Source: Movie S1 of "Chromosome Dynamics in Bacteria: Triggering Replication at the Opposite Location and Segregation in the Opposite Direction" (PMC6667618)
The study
The authors use strains in which the supply of the replication initiator DnaA can be controlled, and follow chromosomal loci and polarity proteins in live cells by fluorescence microscopy.

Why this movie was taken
It follows the replication origin (ori) in strain PM500 when DnaA is kept too low to start replication. The only dnaA copy is driven by a vanillate-inducible promoter. Cells were given xylose for 1 h to make CFP-ParB(pMT1), which binds a Yersinia pestis parS(pMT1) site inserted about 1 kb from ori; the cyan focus therefore marks ori. Swarmer cells were isolated by synchronization and put on M2G agarose pads. The movie is understood to be the condition without vanillate (inferred from the caption). Phase contrast (cells dark) is overlaid with CFP (cyan), in a single panel. The matching figure was imaged every 30 min; the movie's own interval is not stated and no clock is visible in the frames supplied. Scale bar 2 µm.

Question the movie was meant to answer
Where in the cell is ori, and does its position or number change over time, when DnaA is too low to start replication?

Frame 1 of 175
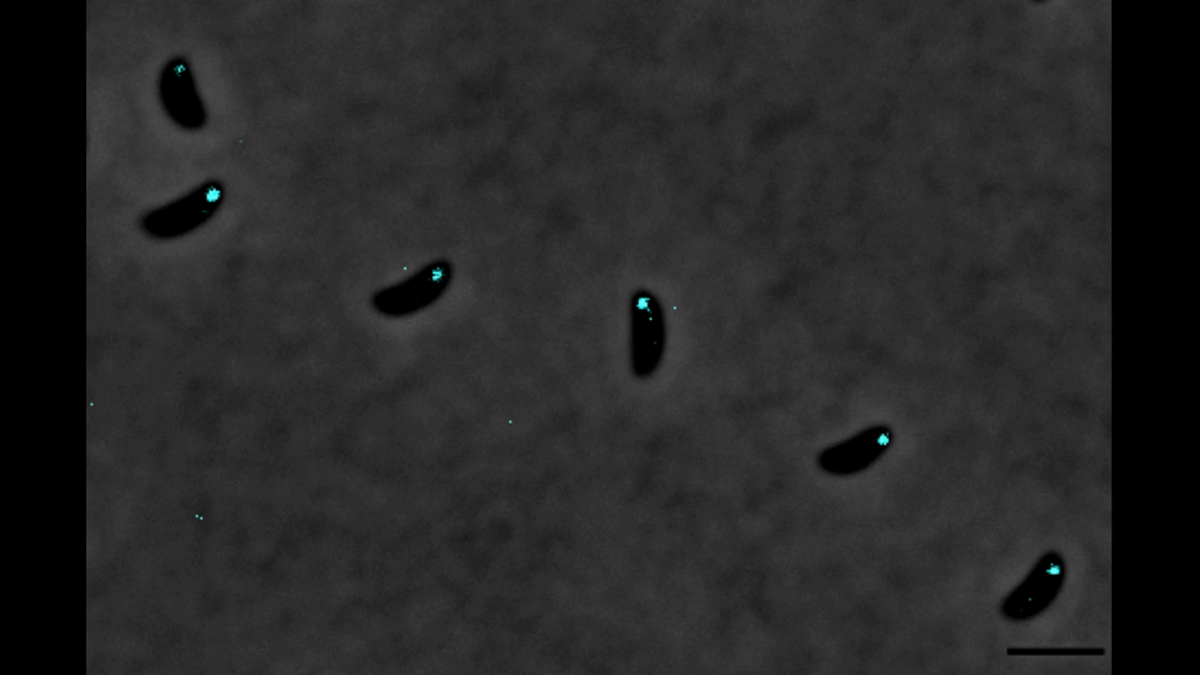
Each of these Caulobacter swarmer cells appears to hold a single, unreplicated chromosome with its origin near one pole. All six cells are short, about 2 µm, and each has one main CFP-ParB(pMT1) focus just inside one end, as expected for a synchronized G1 population. The lone pixels elsewhere are probably detection noise rather than extra origins.

From other work, native ParB bound to parS near ori is held by the PopZ matrix at the old pole, while the terminus lies toward the new pole. Normally, as the swarmer becomes a stalked cell, DnaA opens ori and loads the replication machinery. ParA then draws one duplicated ParB-parS complex to the opposite pole, and the other stays behind. The pMT1 tag only reports where ori is; Caulobacter's own ParABS system moves it.

Here the only dnaA copy needs vanillate, which is understood to be absent, so DnaA should be too scarce to start replication. The experiment asks whether an unduplicated ori stays at its pole while the cell ages and grows. A lasting second focus would suggest that replication escaped the block, whereas relocation of a lone focus would mean that polar anchoring had failed or that ori had been actively moved. The polar focus probably marks the old pole, but no stalk or polarity marker confirms it.

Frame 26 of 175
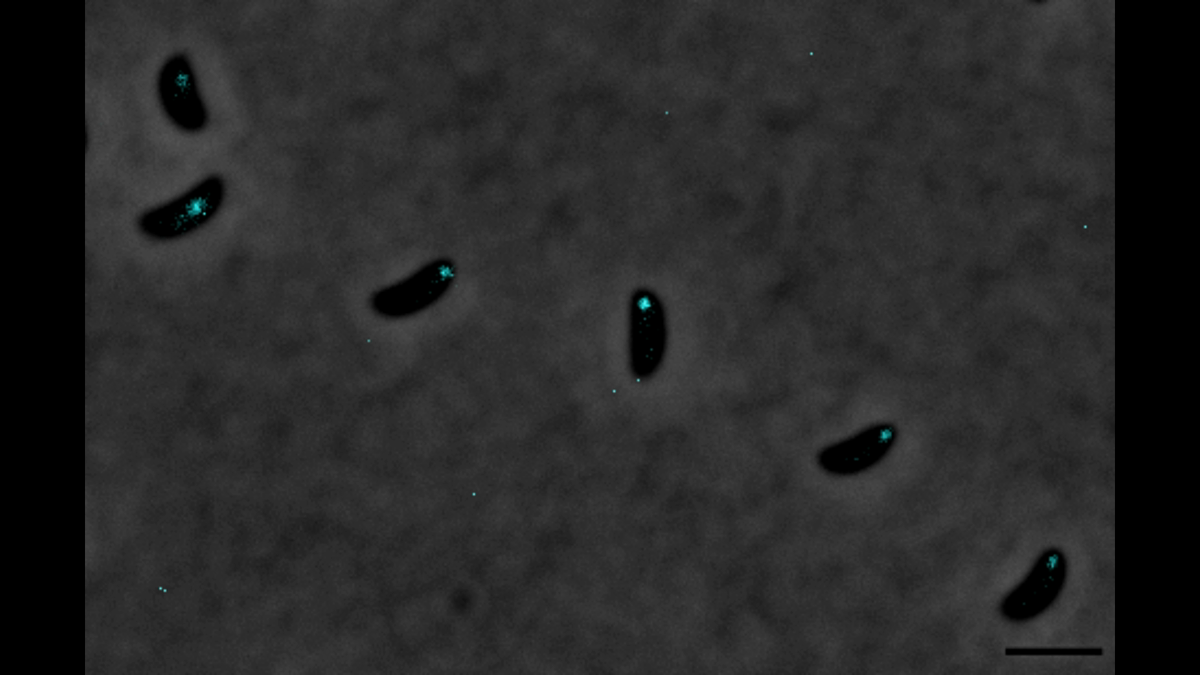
In one cell, the single ori has left the polar region without visibly duplicating. The ParB(pMT1) focus in the second cell from the upper left now lies about 0.75 µm from its starting pole, roughly 0.5 µm further in, and no separate focus remains behind. The uppermost cell's ori has shifted inward by a smaller amount, about 0.3 µm, while the other four keep theirs near the pole. The cells have elongated by only about 0.1 µm, so growth at the pole cannot account for the larger shift.

This suggests that ori can loosen from its polar anchor before replication. Two explanations remain open: ParA may be pulling the unreplicated ParB-parS complex, or the complex may have come free of PopZ and be drifting with the nucleoid. The faint signal trailing toward the far pole is too diffuse to count as a second ori; it could be unbound CFP-ParB or blurring from movement. Focus brightness changes differently from cell to cell, falling in the fifth and lowest cells but rising in the upper two, so it says little about ori number.

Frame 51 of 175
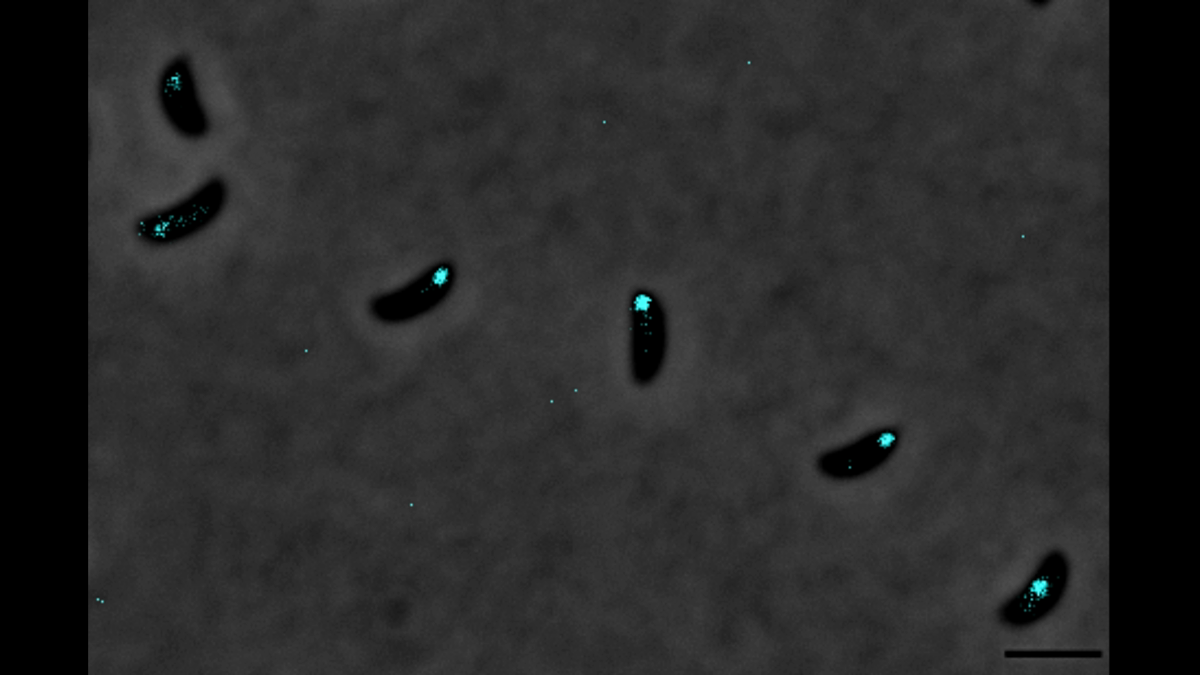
A lone ori has now crossed most of one cell, and a second cell has begun the same journey, both without visible duplication. In the second cell from the upper left, the densest ParB(pMT1) cluster lies about 0.4 µm from the opposite pole, roughly 0.9 µm further in the same direction. In the lowest cell, ori left its pole and lies near midcell, roughly 0.6 µm inward. Neither cell retains a compact focus at the starting pole, and each has elongated by only about 0.1 µm.

Continued movement in one direction favours ParA pulling on the unreplicated ParB-parS complex over aimless drift, though turning of the whole nucleoid remains possible. Scattered signal along the second cell makes its count, and the exact place of its ori, less certain. The other four oris barely moved, so release is probably asynchronous between cells. The foci in the four cells with the clearest signal have brightened two- to fivefold with no change in focus number, more than one duplication could produce, so focus or display scaling is the likelier cause.

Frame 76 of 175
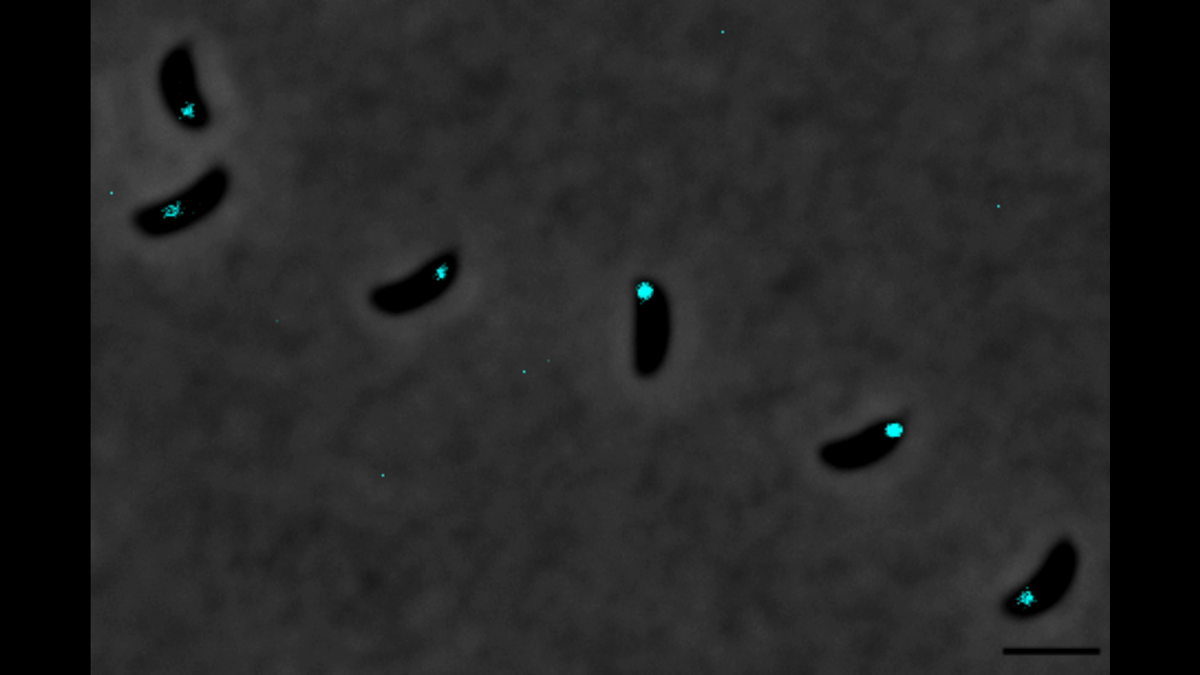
Single origins have now crossed to the far half in three of the six cells, still without visible duplication. In the uppermost cell, the ParB(pMT1) focus moved almost 1 µm and lies roughly 0.4 µm from the opposite pole. In the lowest cell, ori moved about 0.6 µm further, to within 0.6 µm of that pole. Neither cell has a focus left behind. Elongation is only about 0.1 µm, so growth cannot explain these shifts.

Repeated long transfers toward the far pole strengthen the case for ParA acting on an unreplicated ParB-parS complex, although whole-nucleoid turning remains possible. In the second cell from the upper left, however, ori appears to have slipped back toward midcell, by 0.1 to 0.4 µm depending on which part of its earlier scattered signal marked ori. If so, it had not been captured firmly at the new pole, perhaps because too little PopZ is there. Its signal is now one cluster, easing the earlier doubt about ori number. The other three oris remain near their starting poles.

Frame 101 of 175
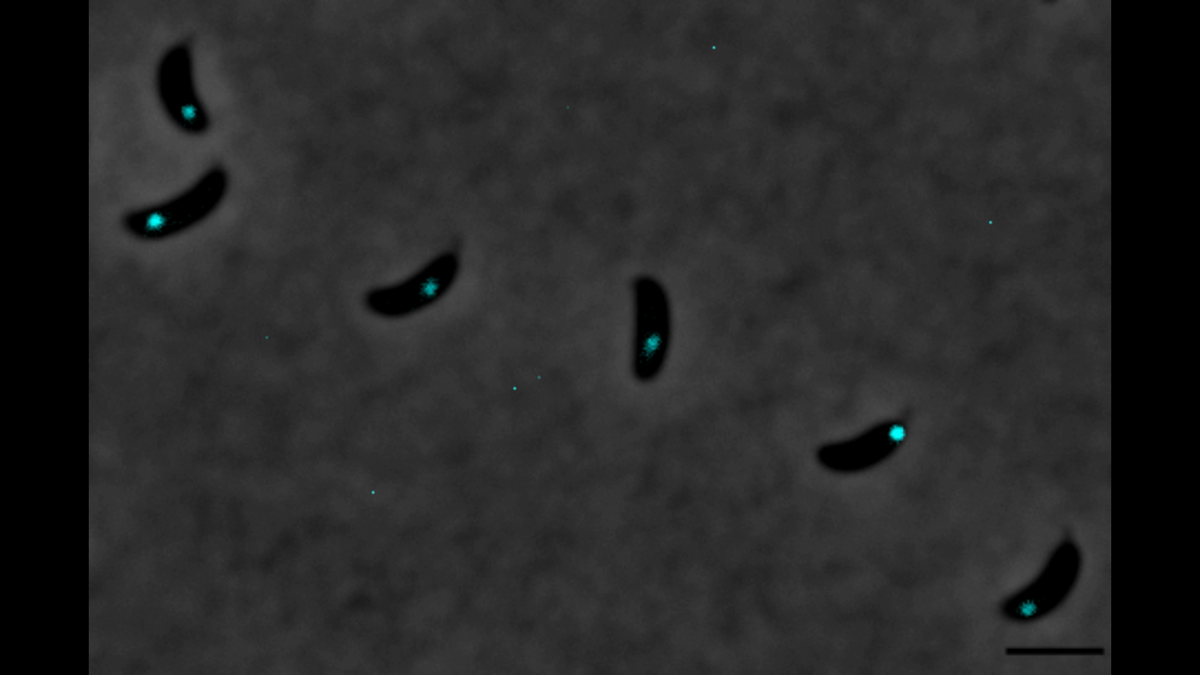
Unduplicated origins have now left the starting pole in five of the six cells. In the fourth cell from the left, ori moved about 1.1 µm, past midcell into the far half. In the third cell, ori advanced about 0.4 µm to just short of midcell. Neither cell shows a second focus left behind, as expected if DnaA remains too scarce to start replication. In the second cell from the left, ori regained about 0.4 µm toward the far pole, so its earlier slip was temporary. That recovery, and the single direction of net travel across cells, favours ParA pulling over free drift, though neither ParA nor the rest of the nucleoid is seen.

Faint pointed extensions at the starting poles of several cells are probably young stalks. If so, ori is leaving the old pole, and stalk development is proceeding despite the replication block. Only the fifth cell still holds ori tightly at its starting pole.

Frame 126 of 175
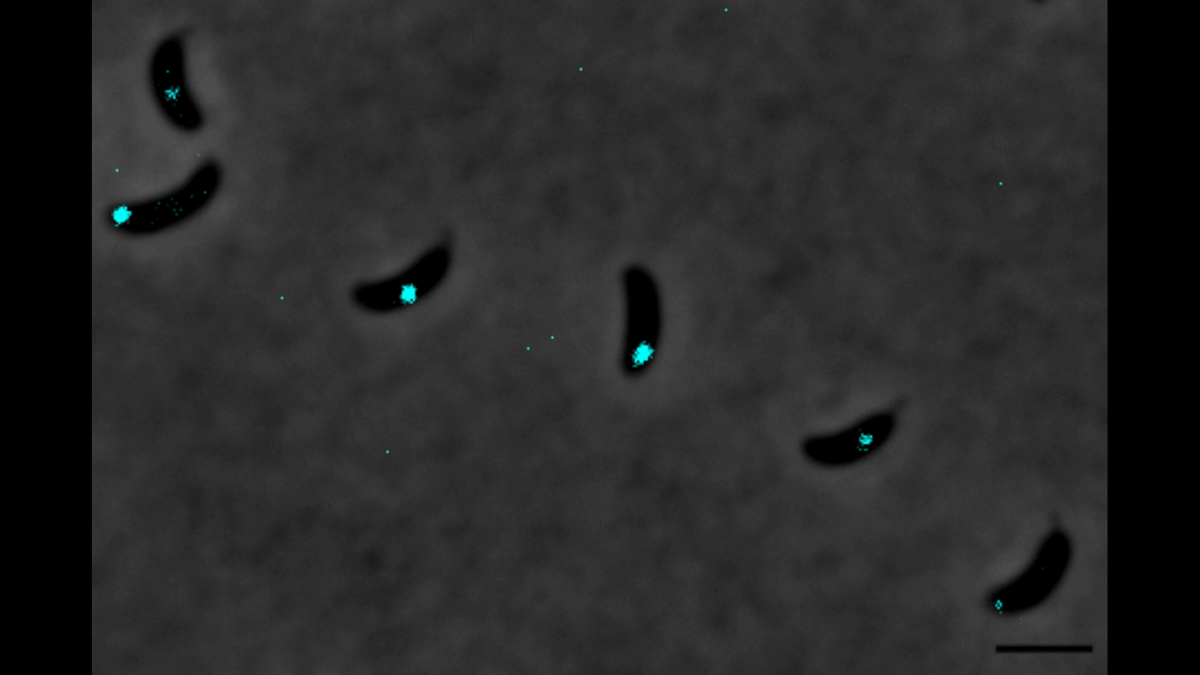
All six unduplicated origins have now left their starting poles. In the fifth cell, the last holdout, the ParB(pMT1) focus moved about 0.6 µm inward and left no focus behind. A clearer stalk-like extension now marks the pole it left, strengthening the view that ori departs from the old pole while stalk development continues without replication.

In the second and lowest cells, ori advanced another 0.4 to 0.55 µm to sit 0.2 to 0.3 µm from the opposite pole, so it has probably reached the new-pole anchor, which in other work is PopZ (PMC10120649). The lowest cell's signal is faint, so its position is less certain. Ori also progressed in the third and fourth cells, to about midcell and deeper into the far half. In the uppermost cell, however, ori slipped back toward midcell: it lies about 0.25 µm nearer the starting pole and 0.4 µm further from the far pole, the difference being growth. Ori movement therefore seems biased toward the new pole but reversible until capture, as could happen if ParA's pull lapses, though ParA is not seen. No cell shows a compact second focus, consistent with blocked initiation.

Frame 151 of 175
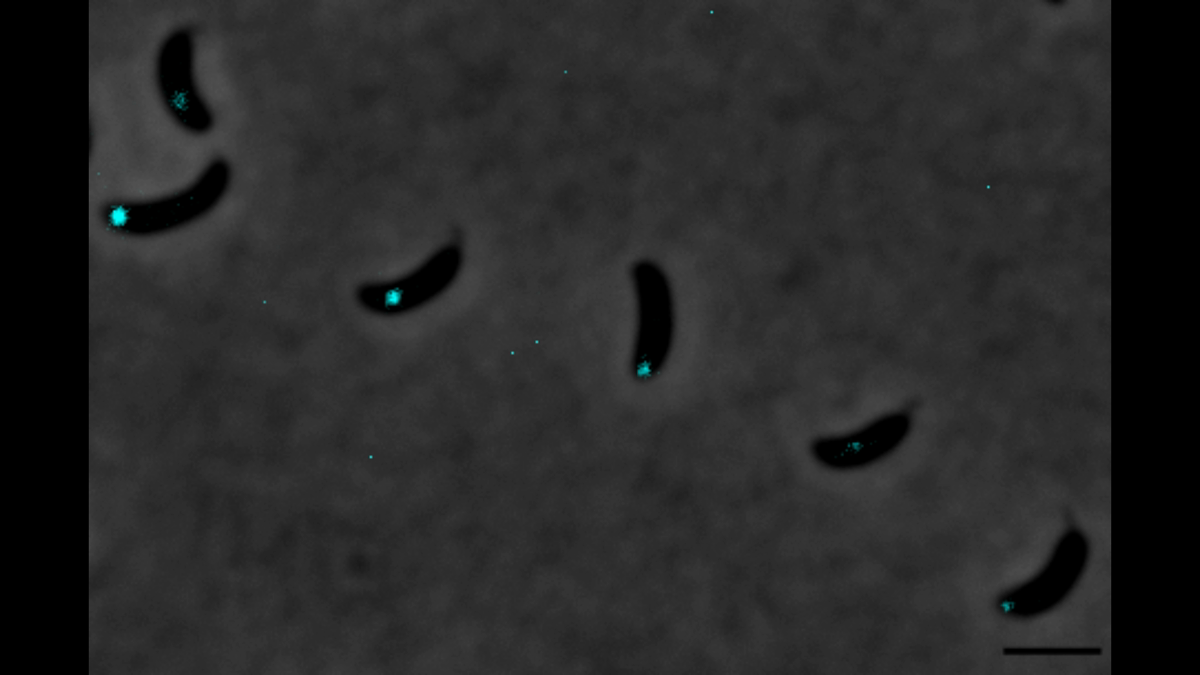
Unduplicated origins are still moving toward the far pole, and the two that had arrived are staying there. In the second cell, ori keeps about 0.3 µm from the pole opposite where it began even though the cell lengthened by about 0.3 µm, and in the lowest cell it is still closer to that pole. This fits capture, probably by PopZ, although PopZ is not seen. In the fourth cell, ori advanced to within about 0.2 µm of the far pole to join them. The third cell's ori moved about 0.5 µm into the far half, and the fifth cell's faint ori moved a similar distance to just beyond midcell. The uppermost cell's ori has resumed a modest advance of up to 0.3 µm, which puts it in the far half again but short of the pole.

The cells elongated by only about 0.1 to 0.3 µm in this interval, and stalk-like extensions persist at the starting poles of four cells, so growth and polar development continue with no compact second ori in any cell. The staggered arrivals fit ParA-driven transport that needs no replicated sister, but without a terminus marker, whole-nucleoid reorientation cannot be excluded.

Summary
Native ParABS normally segregates duplicated origins in Caulobacter. In other work, PopZ holds ParB-parS at the old pole, and ParA carries one copy across only after parS has been replicated (PMC9945499, PMC10120649). Here, with DnaA presumably too low, single origins moved without visible duplication. The movie consists of seven separate images, each held for 25 frames, so events are known only to within one interval. If that interval is the figure's 30 min, the movie spans about 3 h.

At frame 1, all six cells held ori near one pole. Ori in the second cell had moved inward by frame 26 and neared the opposite pole by 51. The uppermost and lowest cells' oris reached the far half by 76 and the fourth cell's by 101. The third cell's ori neared midcell by 101 and just passed it by 126; the fifth cell's left last, by 126. At 151, three oris lay at the far pole and three in the far half, the fifth only just beyond midcell.

Cells lengthened by about 0.6–0.7 µm, and the second by about 1.0 µm, too little to explain near-complete crossings. No cell divided. Stalk-like extensions mark four of the departed poles as probably old.

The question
Ori starts near the probable old pole, leaves it, and moves toward the opposite pole as a single focus. Frames 1, 76, 126 and 151 show this best. Position therefore changes in all six cells, but number does not visibly change: no compact second focus appears in any image.

The movie answers the position question clearly for these cells, and the number question fairly well. In the study's Movie S2, where DnaA is induced in the same strain, two foci separate in most cells by the second image, so this marker can report duplication. One cell there took longer to resolve its pair, so very close oris could still be missed here, and scattered signal limits one count (second cell, frame 51). DnaA depletion is inferred, and too little DnaA to replicate need not mean none; DnaA has itself been implicated in coordinating segregation (PMC10120649). The movie shows neither ParA, PopZ nor the terminus, so it cannot establish the mechanism or separate ori transport from whole-chromosome reorientation. Six cells give no reliable population frequency.

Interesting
1. Origins leave at very different times, the second cell's by frame 26 and the fifth's only between the images at 101 and 126. Their progress also differs: the fourth's covers about 1.1 µm in one interval, whereas the third's advances about 0.4–0.5 µm in each of three. Release may depend on variable anchor strength or cell-cycle state. The asynchrony is clear; its cause is a guess. Imaging PopZ and ori together, while varying PopZ levels, would test it.

2. Origins can slip back. The uppermost cell's retreated by 0.25–0.4 µm between 101 and 126. The second cell's seems to slip by 0.1–0.4 µm between 51 and 76, but scattered signal makes that one uncertain; it later stayed at the far pole. A lone complex may lose its ParA track until the new pole captures it. I am fairly confident of the first reversal, less of the second or the reason. Faster imaging with labelled ParA, PopZ and terminus, plus a dominant-negative ParA, would test this.

3. Stalk growth and ori release may be separable. The fifth cell has a small extension at frame 76 while ori is still polar, whereas the second and fourth cells' oris cross with no obvious stalk at any time, and the lowest cell's leaves before its stalk is clear. Confidence is low because thin stalks are hard to see. A stalked-pole marker and stalkless mutants would test it.

